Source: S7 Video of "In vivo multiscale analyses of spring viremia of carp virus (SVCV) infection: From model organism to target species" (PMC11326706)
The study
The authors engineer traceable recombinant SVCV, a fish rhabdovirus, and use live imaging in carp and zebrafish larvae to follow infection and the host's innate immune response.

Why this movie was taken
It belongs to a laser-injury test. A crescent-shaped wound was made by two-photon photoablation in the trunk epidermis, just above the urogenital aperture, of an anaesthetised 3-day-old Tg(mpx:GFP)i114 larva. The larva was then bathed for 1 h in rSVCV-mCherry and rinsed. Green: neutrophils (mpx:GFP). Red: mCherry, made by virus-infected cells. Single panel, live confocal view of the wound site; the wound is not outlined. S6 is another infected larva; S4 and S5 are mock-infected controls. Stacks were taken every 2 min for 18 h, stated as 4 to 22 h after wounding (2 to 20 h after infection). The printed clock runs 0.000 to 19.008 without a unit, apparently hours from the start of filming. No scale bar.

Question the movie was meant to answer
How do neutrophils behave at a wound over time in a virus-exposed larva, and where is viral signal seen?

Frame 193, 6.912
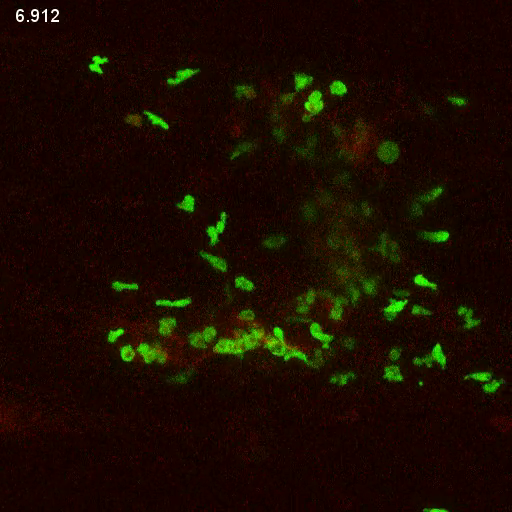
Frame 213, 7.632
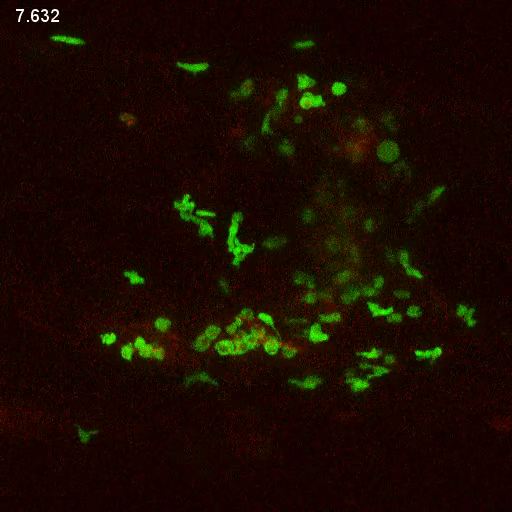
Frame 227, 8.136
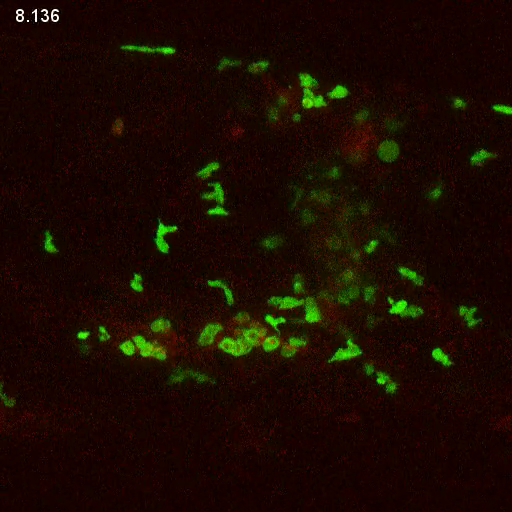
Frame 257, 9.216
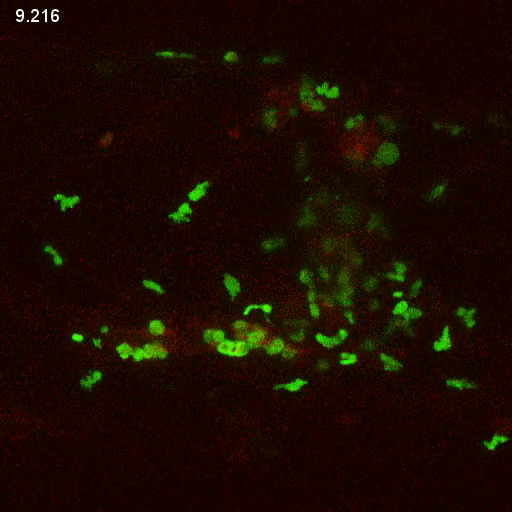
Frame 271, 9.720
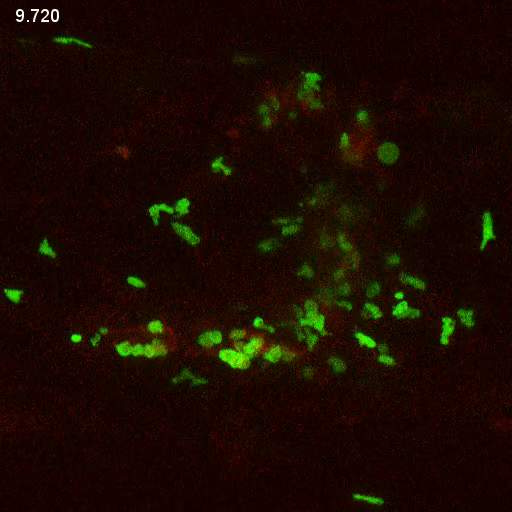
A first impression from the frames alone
A granular red patch emerges hours into infection and then plateaus. Seen: red signal absent or barely detectable early becomes an irregular granular patch, brightening mainly through about frame 363 and then nearly stable. It lies away from the burned tissue. Earlier comparison found no equivalent in either mock larva or the other infected larva. Inference: the delayed onset suits viral gene expression in a small group of surface cells, possibly entering away from the wound. The plateau could mean containment, host-cell death or reporter saturation. Gut contents or pigment cells remain possible.

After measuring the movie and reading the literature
Slowly spreading red infection patch near fish vent
In one wounded fish larva bathed in red-labelled virus, a grainy red patch appears near the vent, away from the wound, about six hours after infection and slowly spreads, most likely an ordinary focus of viral infection in the skin or fin fold.

No viral RNA, spectrum, depth or brightfield exists for this larva, so what follows shows a growing red patch and infers a virus.

Larvae bathed in this rhabdovirus usually show infection first as small red foci in skin and fins. Is the faint patch beneath the wound in S7 one of them, or gut, pigment or an artefact?

The patch is real (1 patch, 1 larva). With neutrophils masked it is the largest new red area in the movie, rising from 0.4 to about 10 grey levels over background; masks moved sideways drift at most about 1.7. The first reading needs three changes. The rise begins near frame 115, about 6 h after infection, not at frame 182, give or take 15 frames or more because neutrophils pass and brightness dips then. It slows but does not stop: 81% of final signal by frame 363, slowly climbing after. And the other infected larva does have such a patch, five times larger, dorsally beside its wound.

The patch extends outward. The animal drifts by up to 16 pixels, so I aligned it on two fixed spots; area still grows from 810 to 5265 pixels, and half-time runs from frame 202 at the seed to 367 at the rim. The rings are not strictly in order, the seed was picked as the earliest area, and which edge lags depends on alignment, so I claim outward growth only, with no direction. Containment or cell death is untested; display saturation is excluded.

Gut contents fit poorly: the gut fades while the patch brightens, and the patch is grainy where mock S4 shows a smooth duct brightening and S5 a moving gut end. That S4 brightening still counts against certainty, and colour does not help, since a static autofluorescent spot has the same red-green ratio.

The paper makes this ordinary. Red signal exceeds mock by 6 h in a flow assay, and 24 h foci appear in ventral trunk, ventral fin fold and away from wounds. It does not mention this patch or plot red over time. The nearest other paper I opened, on a goldfish herpesvirus, describes skin foci that grow and merge over days.

My reading: viral mCherry about 80%, epidermal cells about 65%. Patches of this kind appear in 2 of 2 infected and 0 of 2 mock larvae, at the vent in only 1 of 2. Direct entry cannot be told from seeding by the wound. Neutrophil avoidance is not shown. What remains is one timed growth record, n = 1.

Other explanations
1. Gut contents or terminal gut/urogenital duct autofluorescence (about 10%). For: beside the vent; mock S4 duct brightens there (+6.5, 1025 px). Against: patch is granular, extends past the visible duct line, grows while the gut fades, and shifts only as the landmarks do.

2. Pigment-cell, debris or dying-cell autofluorescence (about 8%). For: no spectrum; red/green gain ratio is 3.4 in the patch but 6 in gut and 3.2 in a static autofluorescent spot, so the ratio does not separate mCherry from autofluorescence. Mock S5 also gains small new spots. Against: mock spots are compact and do not spread.

3. Drift, focus or display change (about 2%). Against: growth persists after registration and null masks drift at most about 1.7; the S4 step near frame 445 was left out.

4. GFP bleed-through. Rejected: signal persists with dilated GFP masking.

5. Seeding from the wound instead of direct entry: not separable. The seed lies below the wound row, not touching it, but out-of-plane or fluid spread is possible.

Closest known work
Nearest: PMC11326706 (source, opened): same virus and same kind of peripheral foci, including ventral trunk and fin fold; shown as stills from 24 hpi. Left as new: only the timed onset and growth of one focus.
PMC10459324 (opened, passages): CyHV-2 in goldfish larvae after immersion; small skin foci that grow and coalesce over days; different virus, daily sampling.
PMC3033377 (opened, passages): IHNV in zebrafish larvae, infected cells from 6 hpi, but injected; cites fin base as entry site in trout.
PMC4198741, PMC3166907, PMC10051318 (search abstracts only, not opened): cyprinivirus skin entry in carp, and failure of immersion in zebrafish.
No live time-lapse of a fish rhabdovirus skin focus turned up in six searches.

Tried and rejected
Gut-material drift. GFP bleed-through. Display saturation. Duplicate frames: none. Drift as the cause of spread: tested and not sufficient. My earlier statement that the upper and lower-left edges lag at frames 211 and 286: withdrawn, because after registration the slow sides are down and right (half-times 382, 397) and left is early (247). Red/green ratio as a test of mCherry: uninformative. Neutrophil avoidance: threshold-dependent, dim green cells cross the patch. Uniqueness to S7: wrong, S6 has a larger patch. S4 late brightening as a mock equivalent: smooth, duct-shaped, partly a step near frame 445. First script failed on import.

